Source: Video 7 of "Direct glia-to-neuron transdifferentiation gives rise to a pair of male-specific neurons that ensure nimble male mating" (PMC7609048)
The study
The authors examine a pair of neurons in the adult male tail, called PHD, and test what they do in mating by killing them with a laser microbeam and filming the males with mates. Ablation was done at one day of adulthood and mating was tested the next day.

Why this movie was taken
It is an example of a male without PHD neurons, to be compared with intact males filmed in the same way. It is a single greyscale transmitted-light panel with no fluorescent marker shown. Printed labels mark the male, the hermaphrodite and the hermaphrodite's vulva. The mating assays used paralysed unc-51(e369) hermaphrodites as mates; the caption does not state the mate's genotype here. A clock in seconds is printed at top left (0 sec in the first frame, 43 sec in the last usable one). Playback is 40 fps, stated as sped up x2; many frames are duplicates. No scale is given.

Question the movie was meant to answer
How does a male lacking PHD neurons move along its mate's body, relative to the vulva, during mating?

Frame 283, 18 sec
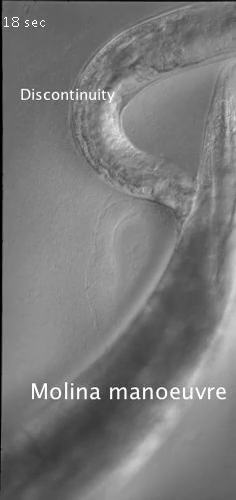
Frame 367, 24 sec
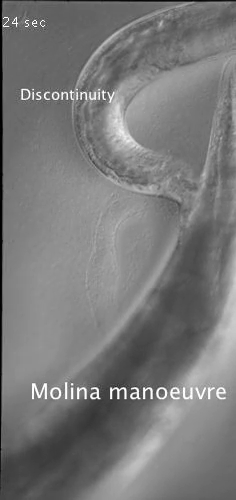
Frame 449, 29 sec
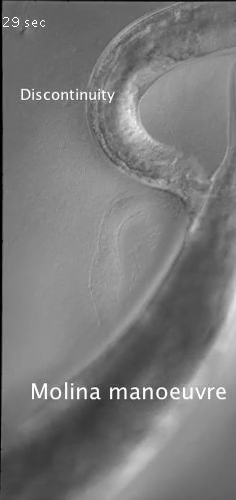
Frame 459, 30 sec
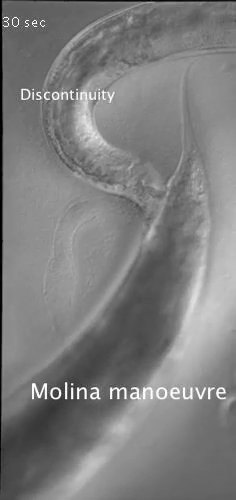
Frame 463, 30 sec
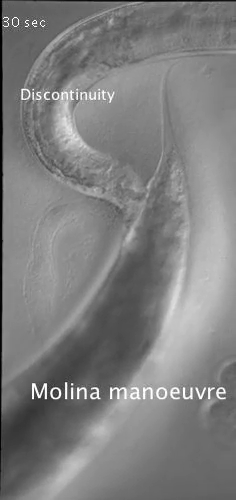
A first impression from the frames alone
Outward run ends in a roughly 22-second locomotor freeze with grip and arch preserved. Seen: from about 14 to 36 sec the tail keeps its place on her tissues and the arch barely changes. Backing then starts abruptly and runs to the vulva in about five seconds. The male neither lets go, circles her tail nor drifts back. Inference: the circuit sits in a stable holding state in which contact is maintained but neither forward nor backward drive wins. That points to failed initiation of the switch, since backing works once begun. The intact male in Video 5 paused about three seconds at a similar place, but one animal of each kind cannot assign the cause to PHD.

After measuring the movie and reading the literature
Known turn-point stop; trunk shifts during it
One male worm lacking the PHD neurons stalls for over 20 seconds at the far end of its run along its mate, a defect its authors already report, but its body is not wholly frozen: the trunk shifted in three of the five stretches of the stall that were measured, each time while the mate's body also moved.

First, what could not be tested. This is one ablated male and one manoeuvre. Nothing here can assign the hold to PHD loss, and the male's head is off screen, so whether its front end kept moving is unknown.

A male that loses the vulva may run forward along his mate, arch his tail at the far end, then back up to the vulva. Here the turn takes far too long. The authors' 'Discontinuity' label is present from about 10 to 36 s, so the reader's 22 s is fair but slightly short. The clip is not padded with repeated frames. Over frames 301-361 male, mate and agar are all still to within 1-2 px. The late hold on the same mate tissue rests on inspection, because tracking failed after the stage moved.

'Freeze' needs correcting. Measured against the agar, the trunk moved in three of five windows: 7-11 px tailward, then 12-13 px headward, then 9-10 px headward. In the second, the tail moved only about 2 px. In the first, however, the tail moved 11 px along with the mate. And the mate's own body moved in all three moving windows and in neither still one, so the trunk shifts may be passive. They weaken the claim that the body was still; they do not demonstrate competing forward and backward drives.

At the return the trunk leads the tail by about 0.4 s. That is normal: the intact male of Video 5 does it too. Neither of two intact movies shows a long hold; the pauses are about 1.3 and 2.2 s.

The best explanation is the published one. The paper says ablated males often stop at the forward-to-backward transition, that backing is delayed by a stop, and uses this movie as its example. It calls any stop over 3 s abnormal and plots 47 mock against 51 ablated manoeuvres, with acute silencing as a second test. Its ablation control and prodding plots were also opened. Mock males are sometimes discontinuous too (10 of 47, against 32 of 51). The reader's 'failed initiation, intact execution' is essentially the authors' conclusion; the 'stable holding state' remains untested. Prodding near the mate's anus can be neither confirmed nor excluded.

Other work shows pausing when backward drive is silenced during mating and back-and-forth hesitation as a mating module. What remains new is only the length of one stop and trunk shifts confounded by the mate. Whole-body films of several ablated males with immobile mates would decide it.

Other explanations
1. Long stop by chance, not PHD-dependent: mock males also show discontinuous manoeuvres (10 of 47, against 32 of 51 ablated). Seen: one ablated event. About 10%.
2. Ectopic spicule prodding at the mate's anal region holds the tail: reported by the authors during pauses, treated as secondary. Thin structures join tail and mate, but rays, fan and spicules cannot be told apart. No clear rhythmic peak up to 3.8 Hz, without a positive control. Untested, about 20% as a contributor.
3. Mate movement or trapping prolongs the hold: the mate shifts around 27-30 s, but the male stays about 5 s more and the mate was still during 301-361 while the male also stayed. About 10%.
4. Trunk bouts are passive, from the mate or the unseen head: mate patch moved in 3 of 3 moving windows, 0 of 2 still windows. About 65%, now favoured for the bouts.
5. Repeated frames or stage artefact: rejected for 301-437, where agar moved 0 px.

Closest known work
Nearest: PMC7609048 (source; opened): same event, same class, same conclusion of delayed backing. Left as new: only the duration of this one stop and the trunk shifts within it, the latter confounded by mate movement.
PMC3618225 (opened, passages): silencing PVY/PVX makes mating males pause; AVA loss disrupts backing. Different neurons; scanning, not this turn.
PMC10837012 (opened, passages): pausing and hesitant back-and-forth 'rocking' backing as mating modules; cites the Molina manoeuvre but matches no module to it; no PHD ablation in the passages read. So back-and-forth hesitation in mating is itself known.
PMC13013886 (opened, passages): activating tail-region PHD neurons promotes forward-to-backward switching and hesitation; converse manipulation, outside this manoeuvre.
PMC2715377 (search abstract only): control of male tail posture.

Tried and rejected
Frozen or duplicated clip: rejected. Rhythmic prodding: no clear peak, no positive control, so not evidence of absence. Trunk leading tail at the return as a mutant feature: rejected, the intact male of Video 5 does the same at 449-457. My earlier reading of the trunk bouts as likely the male's own drive: lowered after a check showed mate movement in every one. My earlier statement that the tail held its place in all bouts: narrowed, it moved 11 px with the mate in 241-291. Tail-to-mate tracks before 215 and after 440: discarded for template failure. Larger flow totals before frame 281 were not confirmed by template tracking and are not used.

